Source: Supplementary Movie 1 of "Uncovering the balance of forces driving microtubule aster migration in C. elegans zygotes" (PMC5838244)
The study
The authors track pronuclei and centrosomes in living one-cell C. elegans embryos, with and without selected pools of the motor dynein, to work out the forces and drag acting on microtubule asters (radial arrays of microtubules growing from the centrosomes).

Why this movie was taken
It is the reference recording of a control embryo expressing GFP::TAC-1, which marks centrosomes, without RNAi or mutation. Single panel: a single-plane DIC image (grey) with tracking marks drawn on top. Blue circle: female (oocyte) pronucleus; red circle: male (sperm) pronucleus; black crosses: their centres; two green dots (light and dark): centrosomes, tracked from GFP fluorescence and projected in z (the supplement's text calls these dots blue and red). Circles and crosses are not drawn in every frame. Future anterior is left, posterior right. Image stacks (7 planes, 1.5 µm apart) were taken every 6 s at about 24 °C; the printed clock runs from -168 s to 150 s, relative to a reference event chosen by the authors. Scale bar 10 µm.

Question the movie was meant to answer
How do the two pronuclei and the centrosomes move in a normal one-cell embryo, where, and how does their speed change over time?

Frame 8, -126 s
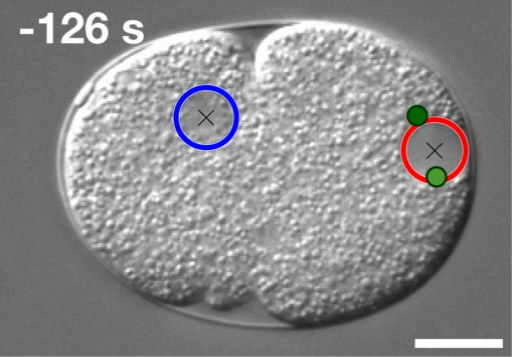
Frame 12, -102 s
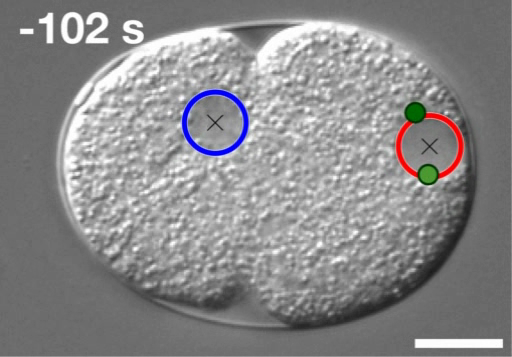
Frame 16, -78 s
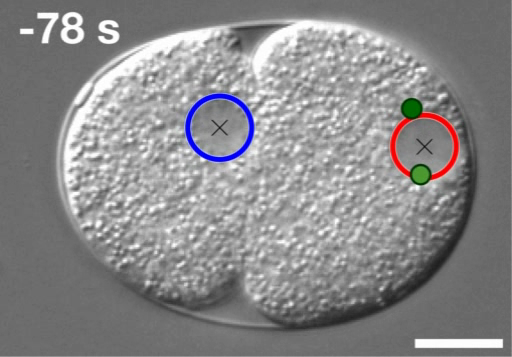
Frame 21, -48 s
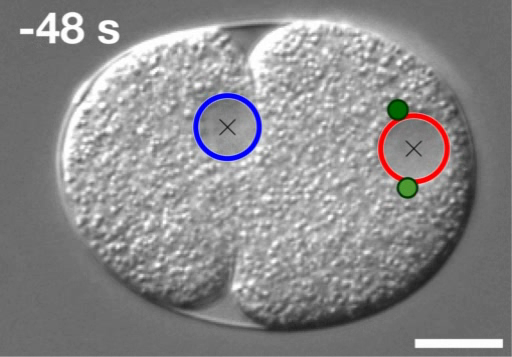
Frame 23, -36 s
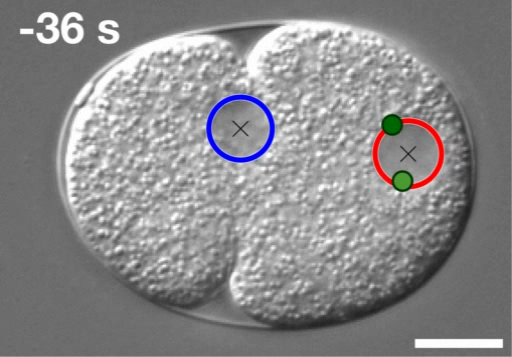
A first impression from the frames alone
Female pronucleus nearly stalls for about 54 s when her leading edge reaches the furrow plane. Frames: between about -108 and -54 s her tracked centre gains only roughly 0.6 µm along the axis, with a backward slip of about 0.7 µm by -90 s. Her posterior edge lies about level with the furrow on her side during this time. She had moved faster just before, while farther from the asters, so distance alone does not predict the stall. Inference: the furrow is a ring in three dimensions. It may hinder her by narrowing the passage, raising drag or driving local flow. The notes treated this as intermittent dynein engagement, but the position of the stall suggests a geometric cause.

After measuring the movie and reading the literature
Egg nucleus slows briefly before its final rush
In one normal worm zygote the egg's nucleus slowed about threefold for nearly a minute just short of a temporary furrow, but in one of two other embryos a similar pause came far from the furrow, and all three pauses could be chance irregularities, so a blockage by the furrow is not shown, although it is not excluded.

The test that would settle whether the pseudocleavage furrow holds up the egg's pronucleus, embryos lacking the furrow or many controls aligned on it, could not be run. There is one control movie.

What is seen. In that control her axial speed falls from 4.4 to about 1.2 µm/min between -108 and -54 s, then rises to 5.8 and 19. The quoted +0.6 µm gain and 0.7-0.8 µm slip are right, and a broken line fits better than a straight one. The 54-s window starts on an outlier, though: it is a threefold slowdown with a brief standstill. Her leading edge was 1.0 to 0.1 µm short of the fold.

Does it follow the furrow? Pauses occur in 3 of 3 embryos that migrate to meeting. Two are within 3 µm of the fold (Movies 1 and 3, the latter while she moves sideways at 4.7 µm/min); in Movie 4 she pauses for 48 s with 7.6-9.6 µm to go. In 3 of 3 she crosses the furrow plane without a stop. In Movie 1 she does so beneath a fold that is still deep, through a gap about twice her width. In 3 of 3, shuffling her own steps gives equally slow windows often enough (P = 0.21, 0.92, 0.10). Pauses do not share an aster distance either.

What speaks against an ordinary pause. Two of three are near the furrow. Movie 1 is slower than the control average for its pronuclear separation, about 1.2 against 4-6 µm/min. She takes one slow step at frame 23, after her edge has passed the plane, and in Movie 4 two slower steps just before it. Movie 4 carries RNAi and a mutation. I also withdraw my earlier suggestion that she simply drifts with the cytoplasm: granules ahead slow with her in Movie 1 but not in Movie 4.

Restart coincides with faster centrosomes, clearly in Movies 3 and 4 and weakly in Movie 1. This agrees with the paper's account of a fast phase driven by aster pull (a check 739-character passage), but cause is inferred.

The source paper plots single control tracks with flat stretches (Supp. Fig. 1b), averages them away (Fig. 1c,d) and treats slow-phase velocity as random. The passages read do not mention the furrow. Searches found no furrow-linked pause; the nearest other paper opened, PMC2323969, notes only that the furrow relaxes as pronuclei meet.

I keep a narrow conclusion: in this embryo a real slowdown falls beside the furrow; hindrance by it is not shown (about 25 %), and an irregular slow phase is more likely (about 60 %).

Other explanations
1) Furrow hinders her, by drag or by local flow: about 25 %. FOR: 2 of 3 pauses near the fold; Movie 1 below the control mean for its separation; in Supp. Fig. 1b one of ten control traces is flat near 0.35 from about -160 to -40 s and two others rise only slowly near 0.36-0.39 (by eye). AGAINST: Movie 4; crossing without a stop in 3 of 3; wide in-plane gap; fold still deep at restart. Flow at the central waist stayed posterior (+2.8 µm/min, frames 11-16), which speaks against local stagnation there.
2) Dynein/aster engagement that comes and goes: about 10 %, not separable. AGAINST: pauses occur at 25-23, 28-27 and 36-33 µm separation, so at no fixed distance; in goa-1/gpa-16(RNAi) the paper finds no female-male velocity correlation earlier than 50 s before meeting.
3) Tracking, jitter or movement in z: about 5 %. Localisation noise and A-P jitter are too small; z is unseen.

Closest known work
Nearest: PMC5838244 (source, opened). Same: this embryo, slow and fast phases, stochastic slow-phase velocity, single tracks with flat stretches. Left as new: only the note that in this embryo the slowdown falls within 1 µm of the furrow plane.
PMC2323969 (opened at keyword passages): the maternal pronucleus migrates while the furrow is present, and the furrow relaxes as the pronuclei meet; mild actin depletion abolishes pseudocleavage. Differs: no female speed or pause in those passages.
PMC7072840 (review) and PMC13712525, both opened at keyword passages: pronuclear positioning; no furrow effect or pause in those passages.
PMC4966953 (keyword search, no match): streaming hydrodynamics, by its abstract.
Searches found no report of a furrow-linked pause; papers outside open PMC were not reachable.

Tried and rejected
- Single-window granule matching: too noisy; replaced by ensemble correlation with bootstrap (28, 33). An injected +4,-3 px shift was recovered (28), which checks arithmetic only. Unusable after frame 20.
- Co-movement with granules as the explanation: came out mixed in Movie 1 and against in Movie 4 (33); withdrawn.
- Whole-interior flow: unchanged at 1.0-1.2 µm/min in Movie 1 (33), so no global stop of streaming.
- Pause at a fixed aster distance: rejected, 25-23, 28-27 and 36-33 µm in three movies (42).
- Furrow release as the trigger: fold still deep at frames 20-22 (6).
- Earlier wording that Movie 4 crosses 'while accelerating': corrected; she approaches steadily at 5-6 µm/min with two slower steps, then jumps to 27 (42).
- Earlier count of three flat control traces: corrected to one flat, two slowly rising (24).
- A simple pause rule (slope below 1.3 µm/min after a run above 2) fires in 3 of 3 movies (42); being so permissive, it does not single out Movie 1.

